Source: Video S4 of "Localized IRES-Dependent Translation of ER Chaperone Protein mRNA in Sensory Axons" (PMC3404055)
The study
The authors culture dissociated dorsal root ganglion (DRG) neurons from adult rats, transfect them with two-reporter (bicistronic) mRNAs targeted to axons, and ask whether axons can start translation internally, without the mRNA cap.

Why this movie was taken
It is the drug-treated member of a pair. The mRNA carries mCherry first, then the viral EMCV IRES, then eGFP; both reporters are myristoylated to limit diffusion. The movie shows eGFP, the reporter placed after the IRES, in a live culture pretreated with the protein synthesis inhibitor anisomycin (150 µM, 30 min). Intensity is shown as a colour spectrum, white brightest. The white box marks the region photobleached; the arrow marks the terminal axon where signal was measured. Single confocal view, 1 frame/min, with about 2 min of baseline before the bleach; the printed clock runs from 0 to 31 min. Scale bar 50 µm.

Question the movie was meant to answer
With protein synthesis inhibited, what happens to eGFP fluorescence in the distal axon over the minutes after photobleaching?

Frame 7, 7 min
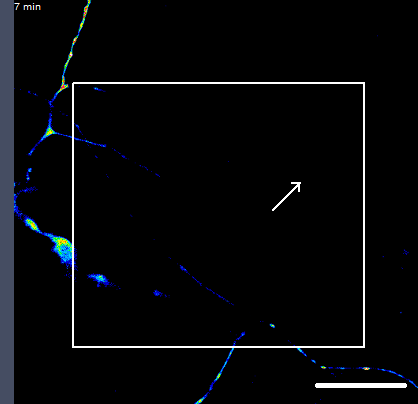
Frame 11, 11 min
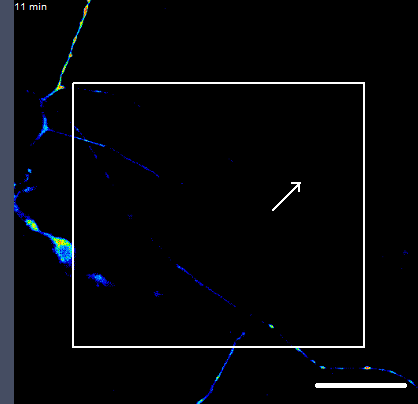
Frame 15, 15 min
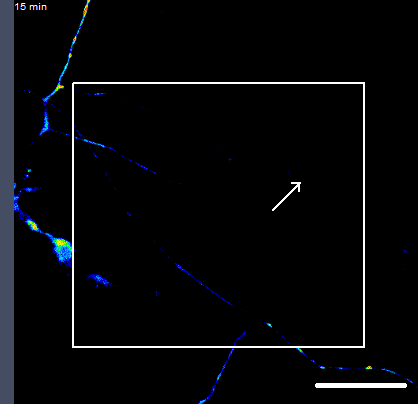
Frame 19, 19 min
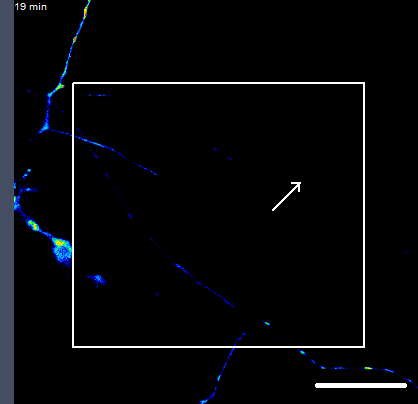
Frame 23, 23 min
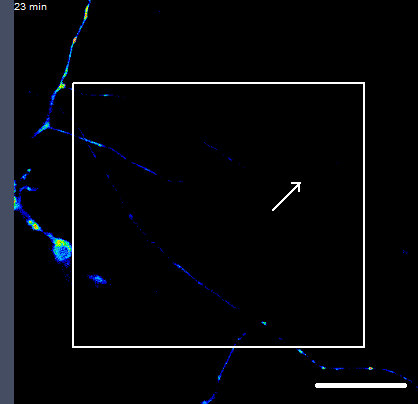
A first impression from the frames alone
Deep axon shaft regains eGFP early and almost uniformly despite anisomycin, without a front advancing from either edge. Frames: a deep stretch is visible again by 4 min, before any continuous path from an edge, and is near a plateau by about 15 min. Widely separated stretches end at a similar fraction (roughly 12–17% in the earlier notes). Knowledge: diffusion of membrane-tethered protein should fall off from the edges. Inference: a fast uniform part suggests reversible GFP dark states or maturation of eGFP made earlier. A slow part at the bend varicosity suggests import through thin shaft, or residual synthesis. Dark states alone do not explain why equally bright terminal beads stayed dark. This matters because such recovery sets the floor for any claim of local translation.

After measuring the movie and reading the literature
Bleached axon regains signal from one side
In one bleached axon with protein synthesis blocked, a deep piece faintly regains green signal within minutes, more so toward one edge of the bleached area, which fits glowing protein moving in from the unbleached axon there, although a partial reversal of the bleaching itself is not excluded.

This concerns one axon in one movie, and its cause cannot be tested from the files: that needs raw images, bleaching of fixed axons, bleaching of both flanks, and a measure of residual synthesis.

Seen: a deep stretch of the bleached axon is invisible in the first post-bleach frame, at 0.026 of its pre-bleach level one minute later, and near 0.12 after about ten minutes. The first reader was right about that. The later flatness is partly imaging loss, since unbleached axons fade to 0.57 and 0.30.

Uniformity is not seen. Late values differ about tenfold along the axon, and pixels equally bright before bleaching return in the deep stretch but scarcely at the bend varicosity or upper terminal at first. The absence of a front is less clear. The display sets dim signal to zero, and the gap next to the deep stretch was dim from the start. Where it can be read, early recovery is ordered by distance from the lower edge (rho -0.80 to -0.87, p=0.04, the floor of the test), but not significantly by distance from the nearest edge (p=0.12), nor at f4 within the deep stretch itself.

Outside the lower edge, unbleached tail is down to 0.21 of its level within 16 µm just after the bleach, then partly recovers, while the cell body at the left edge stays at 0.97. I infer that mobile protein crossed the edge. Against this, a node just left of the box is also down to 0.42, tail values are noisy, and part of the bottom axon never recovers.

A model with a fast lower side and slow left side fits better than a uniform dark state in four of four versions. The margin is sometimes small, and one display curve asks for an added reversible part of 0.17. Fitted mobility (7-22 µm2/s) is high for a tethered protein. Import is therefore my best reading at about 50%, with dark states, a hidden neurite or focus shift, and residual synthesis all open.

Early deep return appears in 1 of 3 anisomycin movies; weak late patches in 3 of 3. Among drug-free movies S5 has an early gradient and S1 does not.

The paper already plots a residual of about 8% at the terminal region under anisomycin (Fig 4D), and photoswitching in FRAP is known. What is left is a small point: where along one axon the residual appears. It is a caution for this assay, not a discovery.

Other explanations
1) Reversible GFP dark state, alone or added to import: about 20%. For: early, flat later, photoswitching in seconds, needed by the gamma 0.7 fit; S1 early recovery shows no steady gradient. Against: bright bend varicosity and upper terminal stay near zero at f4-f6; S6 bright beads 0.001-0.002.
2) Residual synthesis or maturation of eGFP made earlier: about 10%, untested. For: non-zero drug mean (Fig 4D), late patches at the bend. Against: speed and side-dependence.
3) Focus shift or a hidden neurite, e.g. the bottom axon ending about 16 µm from the deep stretch: about 15%, untested.
4) Clipping alone: about 5%. f4 rho with pre-bleach brightness 0.52, p=0.03 (bins treated as independent), but matched pixels still differ.

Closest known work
Nearest opened: PMC3404055 (source), whose Fig 4D already plots the residual recovery under anisomycin. Left as new: only its uneven position along one axon.
PMC4169462 (opened, passages): GFP photoswitching distorts FRAP in seconds; nuclei, no axons.
PMC13440112 (opened, passages): myr-Dendra FRAP in growth cones with anisomycin; inhibition is read as excluding transport; no edge profile in the passages read.
PMC12709255 (abstract only, not opened): geometry effects on FRAP in synapses.
PMC3318116: tried, not in the open collection.

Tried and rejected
Uniform dark-state alone: fits worse in 4 of 4 versions, by little in two. Rejecting any reversible part: withdrawn, since gamma 0.7 asks for 0.17. One diffusion constant for both edges: R2 0.273, too slow for the deep stretch at f4-f6. Nearest-edge gradient: withdrawn as significant (p=0.12). Visible first-frame residual in the deep stretch: none (0.001), though in-box non-axonal blobs keep 0.17-0.26. Bins beside the moving left branch, crossing branch and drifting lower spot are unreliable; S3 and S5 bins on the drawn box or arrow were ignored.

